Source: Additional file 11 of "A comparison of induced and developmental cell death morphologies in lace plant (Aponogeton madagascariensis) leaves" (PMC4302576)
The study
Lace plant leaves form holes by developmental programmed cell death. The authors expose tissue to heat, salt, acid or base at several strengths, film the living cells, and compare their appearance with that of cells in developmental death.

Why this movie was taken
It belongs to the base (NaOH) experiments. Most films show leaf blade pieces; this one uses leaf sheath tissue, which gives a clearer view of the cell interior. The tissue is mounted on a slide in 30 mM NaOH, the milder of the two base doses, under a sealed cover slip. Single panel, colour transmitted-light DIC microscopy, no stain or fluorescent marker; colours come from natural pigments, such as green chlorophyll in chloroplasts. In leaf blades, pink vacuolar anthocyanin changes colour with pH; the sheath's pigmentation is not described. Playback is about 25× real time; no clock or scale bar is visible in the supplied frames.

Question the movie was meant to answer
How do the vacuole, other internal compartments, chloroplasts and plasma membrane look and behave over time in sheath cells exposed to 30 mM NaOH?

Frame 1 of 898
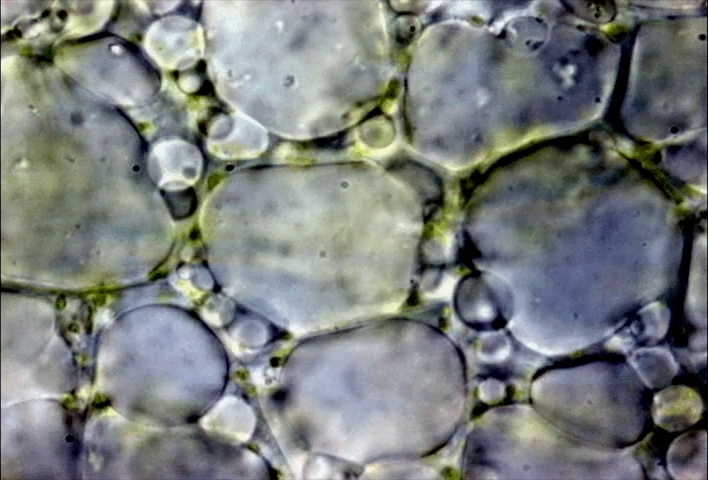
The leaf sheath is built of parenchyma-like cells, in which a large central vacuole normally presses a thin layer of cytoplasm against the wall. The tonoplast holds in an acidic, solute-rich sap. Proton pumps on the tonoplast and plasma membrane maintain the pH gradients that drive transport, and the resulting turgor keeps the cell firm. Sodium hydroxide at 30 mM (about pH 12.5 unbuffered) should challenge all of this by collapsing proton gradients, attacking membrane lipids and proteins and loosening wall pectins. The experiment asks which compartment fails first, and whether the failure resembles developmental death, in which the vacuole is known to rupture.

Here, the large compartments still look full and smoothly bounded, and I see no clear plasmolysis, so widespread collapse has not occurred. They are probably vacuoles filling their cells, although wall, plasma membrane and tonoplast are hard to separate. Chlorophyll lies mostly in the narrow strips and corners between them, as expected for chloroplasts in peripheral cytoplasm. Clear spheres crowd the same junctions; they could be small vacuoles, swollen vesicles, or small cells in section. Some may already reflect alkaline stress, since time since exposure is unknown. Small particles appear within or over the vacuoles, but only motion can show whether streaming continues.

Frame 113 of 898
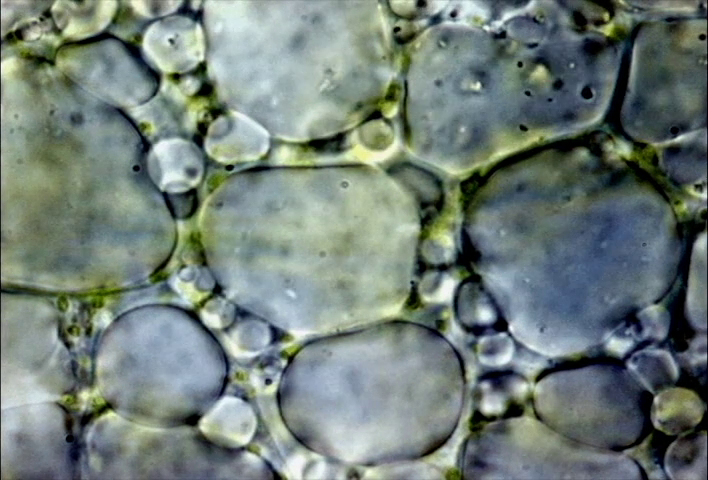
The large vacuoles are still holding their volume, so their bounding membranes have not failed wholesale, but the compartments are starting to remodel. Within about the first 20 frames, the left end of the vacuole below the central cell pulls back from its wall and rounds into a smooth oval, while a chloroplast-bearing strip of cytoplasm opens in the gap. The rest of its outline and its neighbours keep the same focus, so the tonoplast itself probably retracted, perhaps because a cytoplasmic attachment let go or a neighbouring vesicle merged.

Beside the large right-hand cell, a clear sphere narrows steadily into a lens. It is probably losing water or being squeezed by its neighbour. In the junction between the two lower right-hand vacuoles, a single round profile gives way, around frames 75 to 85, to a tight group of shaded compartments. These shape changes favour deformable vesicles over small walled cells, at least for these spheres. The two compartments in the junctions above the central cell keep their outlines, although a small dark grain appears in one of them.

In the upper-right cell, particles change position and more dark ones appear, probably cytoplasmic fragments or aggregates. They show a mobile interior, but Brownian motion could explain this without active streaming. Chloroplasts remain green and peripheral, with no clear retreat of the plasma membrane.

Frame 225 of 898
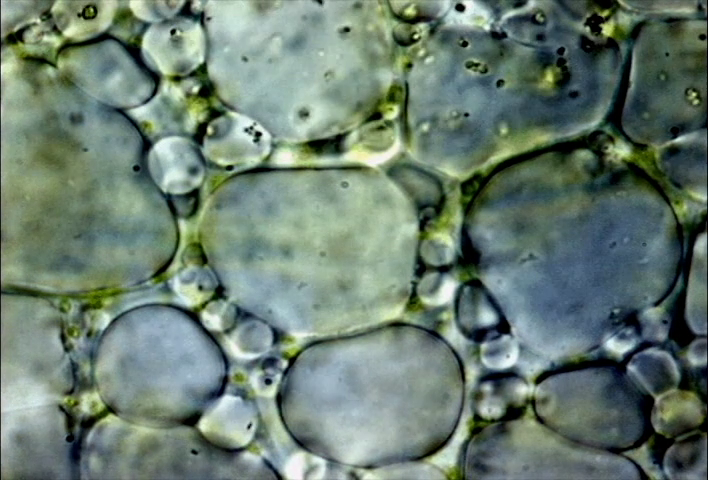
The upper cells are accumulating more and larger particle clusters, while their big vacuoles still hold shape. In the upper-right cell, small dark grains give way to multi-grain clusters that change shape and position. Similar clusters appear in the cell to its right. In the junctions above the central cell, a clump also forms in the clear compartment that was empty before, and grains gather inside the round vesicle near the other end. Each clump moves about but stays inside its outline, which suggests they lie inside vacuoles or vesicles. Alkali may be precipitating sap solutes or proteins, or cytoplasmic fragments may be clumping; some look greenish, so chloroplast material is possible, as is focus drift bringing them into view. Their tumbling fits Brownian motion and does not demonstrate streaming.

The round vesicle above the central cell looks flattened only in the last image of the interval, too brief to count as a lasting change. At the lower left of the central cell, one of two adjacent small spheres swells and bulges outward while its smaller partner remains visible, so it probably takes up water or membrane without fusing yet. This deformability strengthens the vesicle interpretation. Peripheral chloroplasts stay green, and neither vacuole rupture nor clear plasma membrane retreat is visible.

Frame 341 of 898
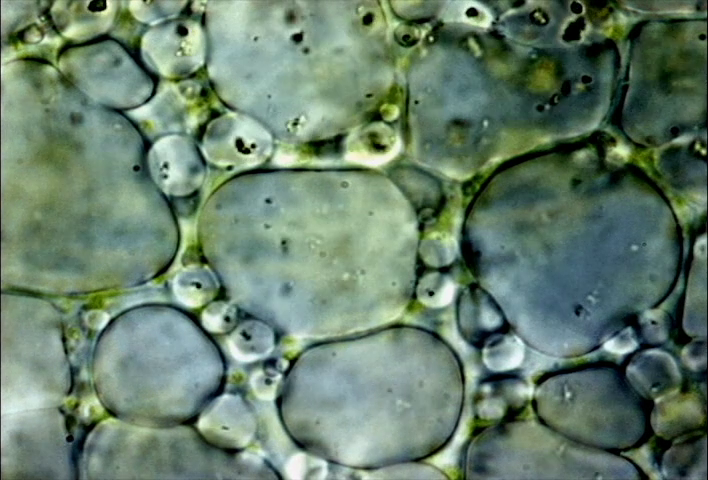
Particle formation is spreading from the upper cells into neighbouring compartments, while the membranes around them still hold. The round vesicle at the junction above the central cell keeps the clump it had already begun to form, but around frame 240 the clump crosses the vesicle's outline into the paler space beside it. That vesicle has therefore probably opened into an adjoining compartment, although overlap of two bodies in depth is possible. Grains gather in the large central and right-hand vacuoles, a pale cluster appears in the lower-right vacuole, and by the end dark grains dot several small spheres around the central cell. Because separate, intact compartments fill at different times while their outlines stay sharp, the grains probably form inside each sap; this weakens the focus-drift and chloroplast-debris explanations.

Alkali is probably crossing the tonoplast and raising vacuolar pH, so that dissolved phenolics, proteins or salts precipitate and clump. Outside cells, adding NaOH is known to help precipitate tannins from an ethanolic plant extract (PMC6271565), so phenolics are plausible but unproven here. The order is only roughly from the upper cells downward: the lower-right vacuole gains grains while the large left vacuole stays largely clear. NaOH may be diffusing inward, with cells differing in uptake or sap.

Chloroplasts remain green, with no vacuole rupture or clear plasma membrane retreat.

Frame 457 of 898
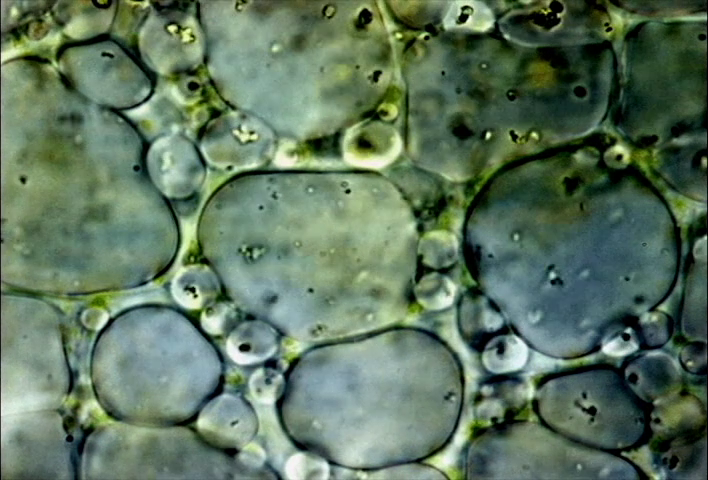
The vacuoles are now in a coarsening phase, in which grains stick together into branched clumps while precipitation grows in compartments lower in the tissue. In the large central vacuole, scattered grains give way to a multi-grain cluster on its left side. The lower-right vacuole goes from a small pale cluster to a large dark branched clump, mostly late in the interval. The lower central vacuole gains only a small cluster, and the round one to its left stays nearly clear, so uptake of alkali or sap composition probably differs between cells.

The clump in the vesicle at the upper left of the central cell is dark at first and bright by the end while staying confined. It is probably tumbling or changing depth under DIC, not changing chemically. At the upper edge of the right-hand cell, two blurred round bodies become sharply outlined spheres, and one gains its own clump. They may be swelling vesicles or ones rising into focus. Such confinement means the membranes still retain particles, though they may already leak ions and hydroxide. Chloroplasts stay green and peripheral, and I see no vacuole rupture or clear plasma membrane retreat.

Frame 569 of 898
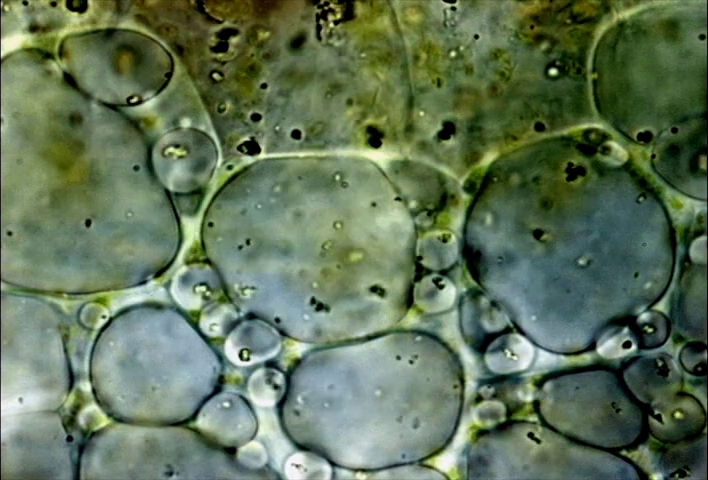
The two upper cells now lose their internal compartmentation, the first clear vacuole rupture. In the top central cell, grains multiply first, and the junction vesicles shrink around their clumps until only the clumps remain, by about frame 501. The vacuole spreads toward one of these corners, so the vesicles may be emptying into it. The tonoplast then lifts off the lower wall, rolls up into a beaded string and is gone by about frame 517. In the upper-right cell, the wall beside the far-right cell bows inward around frames 491 to 507, but chloroplasts enter its vacuole space only at about 531 to 551. That cell therefore probably lost turgor before its tonoplast visibly collapsed. Alkali probably made the tonoplast leaky, then weakened it until sap and cytoplasm mixed. The debris moves strongly during collapse and becomes nearly still afterward, as if settled or gelled.

The ruptured pair turns yellow-brown while the intact lower-left vacuole keeps its tint, so a camera shift alone cannot explain it. Released chlorophyll or phenolics reacting with alkali are possible.

Intact neighbours bulge inward: the central cell's upper wall rises, and the left and far-right cells curve into the ruptured pair. Their vacuoles remain bounded despite growing clumps, so precipitation precedes rupture. The plasma membrane's state in the ruptured cells is unclear.

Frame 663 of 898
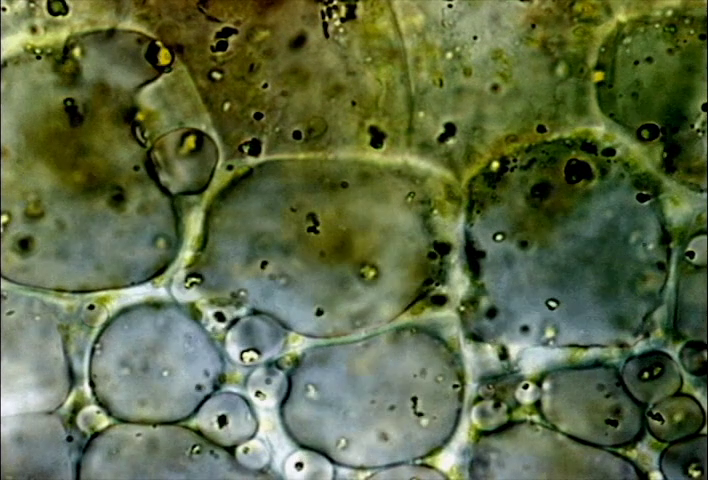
The cells of the next tier now lose their small compartments, mostly by fusion into central vacuoles that stay closed. In the right-hand cell, the partition between two vesicles at the lower left opens early and a clump moves across it. By about frame 631 that pair is partly gone, the pair at the lower right has vanished, and the vacuole has expanded into both corners, becoming angular instead of round. It still has a dark, continuous edge with chloroplasts outside it. One pale vesicle shrinks around its clump and is the last to go.

The central cell does the same: its right-hand compartments disappear one after another, then the two at its lower left, and its vacuole takes over their space up to the wall. Clumps stay behind as markers of where they were. In the upper left cell, the oval vesicle opens into the large vacuole at about frame 650, and their lumens become one.

Alkali probably destabilises these membranes enough to merge them, not yet to open sap to cytoplasm. In leaf-blade cells at the same dose (additional file 10), the authors likewise report vesicles fusing with the vacuole before tonoplast collapse. This supports the spheres being vesicles or small vacuoles within these cells.

The lower vacuoles stay sharply bounded while their clumps grow, consistent with later alkali entry. Browning over the central and left cells could reflect phenolic oxidation or chlorophyll degradation, but out-of-focus material is possible.

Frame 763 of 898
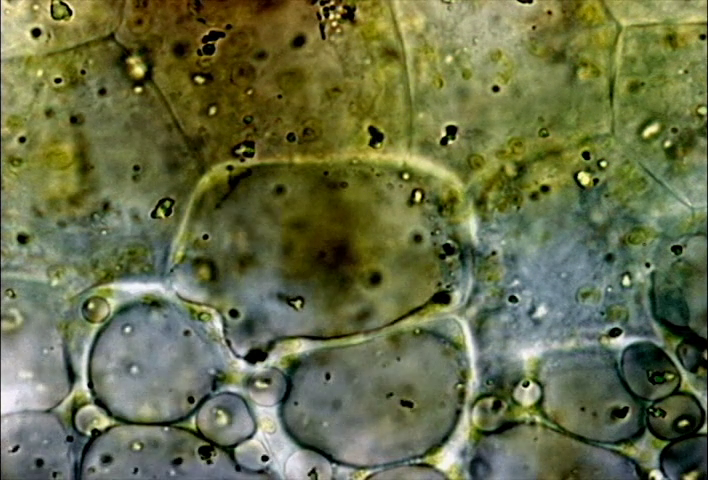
The tonoplasts of the remaining upper-tier side cells now collapse, while the central cell survives between them. The far-right cell fails first, within a few frames of 670. In the right-hand cell, the tonoplast then peels off the lower and side walls, shrinks upward as an irregular beaded sheet and is gone by about frame 690. The upper left cell follows almost at once, losing its last round vesicle and its vacuole outline together. Chloroplasts scatter into their former vacuole spaces, and the curved borders give way to thin, straight walls, as expected when pressure is lost on both sides. Their debris soon becomes nearly fixed, while grains in the intact lower vacuoles still shift, so the mixed contents have probably gelled or settled.

The central cell now bulges sideways into its collapsed neighbours, suggesting retained turgor. At about frames 700 to 710 its lower-left vesicle opens and the main compartment extends into that corner, where a dark clump remains, probably through another fusion.

The brown patch fades in the left cell but deepens in the central one, favouring out-of-focus cytoplasm or chloroplasts there. The top central cell, in contrast, stays brown throughout, so a lasting pigment change is possible in that cell. The lower vacuoles remain mostly bounded.

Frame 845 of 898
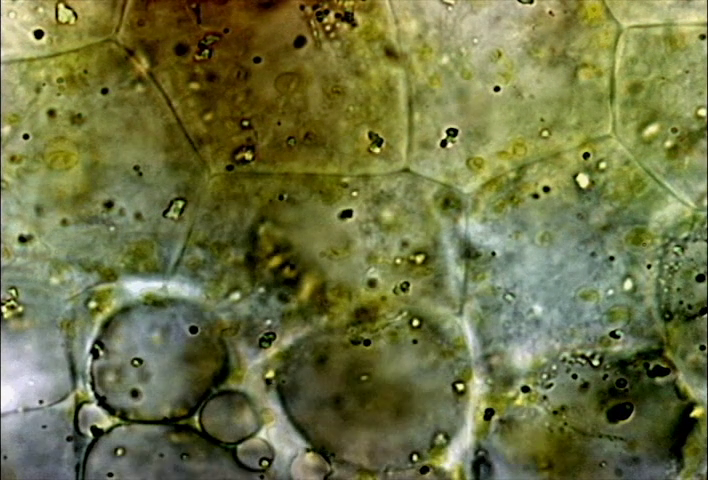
The central cell finally loses compartmentation, and failure reaches the lower tier. Its vacuole stays stable for the first third, then its outline shrinks inward and turns irregular and beaded. Chloroplast-bearing cytoplasm fills the gap to the wall, so the failing membrane is probably the tonoplast. It is gone by about frame 813, and the bowed walls straighten as turgor is lost. The brown patch resolves into a row of discrete golden bodies, probably clumped chloroplasts, which supports out-of-focus cytoplasm over diffuse browning.

In the lower-right cell, the small compartments on the left of the vacuole go first, leaving clumps. Two dark vesicles on its right then open into each other as the central cell collapses, and the vacuole's edge breaks into strings of tiny droplets, perhaps tonoplast fragments resealing into vesicles. A dotted outline remains at the end, so this collapse is still incomplete. The vacuole at the right edge becomes lined with similar droplets.

The junction vesicle beside the lower central vacuole vanishes soon after the central tonoplast, leaving its clump behind. The lower central vacuole stays bounded but rounds upward into the collapsed cell, as expected when opposing pressure disappears. The lower-left vacuole also survives, rounder. The plasma membrane remains unresolved in the ruptured cells.

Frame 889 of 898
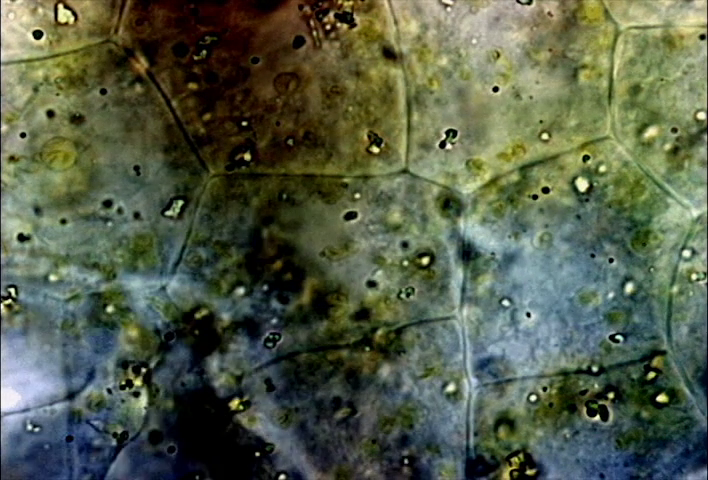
Most of the remaining large vacuoles now fail, leaving only the lower-left corner incompletely collapsed. The lower central vacuole goes first and abruptly, around frames 855 to 861: its smooth outline disappears, chloroplasts and debris spread through its space, and the bowed wall above it settles into a thin, nearly straight line, as expected once turgor is gone on both sides. The droplet-lined vacuole at the right edge opens at about the same time. The tiny droplets and dotted outline in the lower-right cell also vanish, so if they were resealed tonoplast they were short-lived.

The lower-left vacuole fails more gradually. Its edge becomes irregular as grains gather along one side, the adjoining vesicles disappear leaving a clump, and then its tonoplast breaks up, probably weakened by alkali and unsupported by collapsed neighbours. A small pale pocket and a curved boundary below it are still present at the end, so some compartment there remains closed.

Walls persist and chloroplasts remain recognisable, mostly yellow-green, so the vacuolar membrane is the visible point of failure. Whether the plasma membrane ruptured or remains against the wall is still unresolved.

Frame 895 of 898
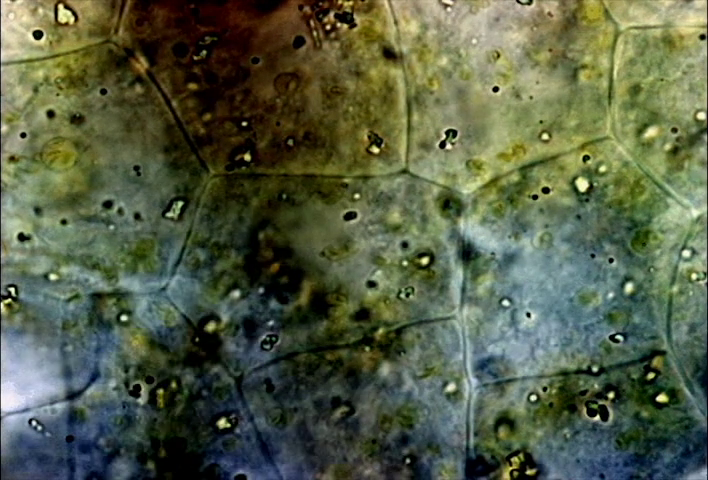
A last bounded compartment in the lower-left corner gives way, and its neighbourhood relaxes. It holds until partway through the interval, then in an abrupt step its curved boundary and the deep shadow beside it vanish, and chloroplasts and blurred cytoplasm occupy the space. A thin wall becomes traceable from the junction below the central cell to a second junction, then downward between the lower-left and lower central cells. It was probably bowed or tilted by one-sided turgor and straightened once tonoplast failure released that pressure. Refocusing is less likely, because the upper cells keep the same sharpness and position.

Grain clumps near the collapse are displaced, while debris in cells that ruptured earlier hardly moves, fitting a local burst of flow into otherwise settled contents. A curved outline at the far left persists, but could be wall or vacuole. Walls and chloroplasts outlast the tonoplasts; plasma membrane integrity remains unresolved.

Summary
Sheath cells rely on the tonoplast to keep acidic vacuolar sap apart from cytoplasm and to sustain turgor. The supplied labels give no clock times, so I use frames; 25× playback at 25–30 frames per second would make the film roughly 12–15 minutes.

At frame 1, large vacuoles and smaller clear compartments are intact, with green chloroplasts between them. By frame 225, grains clump in the upper vacuoles. By frame 341, they appear in many separate, bounded compartments, probably because alkali precipitates sap solutes. Clumps enlarge through frame 457.

Tonoplasts then fail cell by cell: the two upper cells at about frames 507–551, the upper-tier side cells at 669–693, the central cell by 813, the lower central and lower-right cells by about 863, and the lower-left corner by 895. In several cells the small compartments first merge with the still-closed central vacuole (frames 601–663), and only later does the tonoplast peel inward, bead and vanish. Chloroplasts then spread through the vacuole space and debris becomes nearly still. Intact neighbours bulge into ruptured cells, then shared walls straighten, as expected when turgor is lost on both sides.

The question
The movie answers the question partly. The vacuole's behaviour is clear: it accumulates particles, absorbs small compartments, often detaches and rounds up, and ruptures (frames 341, 663, 569, 845). Smaller compartments swell or deform, fuse with the vacuole or each other, and leave clumps (frames 569–845). Chloroplasts stay peripheral until rupture, then scatter; they remain recognisable but look more yellow-green, rounder and probably swollen, although they are then seen face-on. In blade cells at this dose the authors also report swollen chloroplasts.

The plasma membrane is not resolved. Clear plasmolysis is never visible, but the membrane could be pressed to the wall or destroyed. Inward-shrinking outlines near rupture are probably tonoplasts, since chloroplasts lie outside them. For blade cells at this dose, the authors report no plasma membrane retraction.

There is no untreated sheath film. Untreated blade cells (additional file 2) survive six hours without rupture, yet vacuolar clumps appear in some of them late on. Grains alone are therefore not proof of NaOH injury; their rapid growth followed by rupture is the stronger sign.

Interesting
First, precipitation precedes rupture and only roughly follows the same inward order. It could report alkali entering the sap before the tonoplast breaks. The blade film at the same dose fits this: its tint turns from pink to green while vacuoles are still bounded, precipitates follow, then tonoplasts collapse. I am fairly confident about entry, less about phenolics as the precipitate. A ratiometric vacuolar pH dye, phenolic staining and Raman spectroscopy could test this; a weak base at milder pH could separate alkalinisation from membrane damage.

Second, neighbouring cells fail at different times, and the central cell outlasts both flanking cells. Alkali access, sap buffering or lost mechanical support could set the timing. In the upper-right cell, a shared wall bows in before the vacuole visibly collapses, hinting that leakage comes before rupture. The delay is clear; its cause is speculative. Perfusion from a known side, combined with laser rupture of single neighbours without NaOH, would separate these.

Third, many small spheres prove to lie inside the cell outlines revealed by the straightened walls (frames 763, 895), and several merge with the central vacuole while it stays sealed (frames 663, 763). They are probably small vacuoles or vesicles, normal or formed by stress-induced fragmentation. I am confident they are intracellular, unsure of their origin. Tonoplast labelling and three-dimensional imaging before and after NaOH would decide.

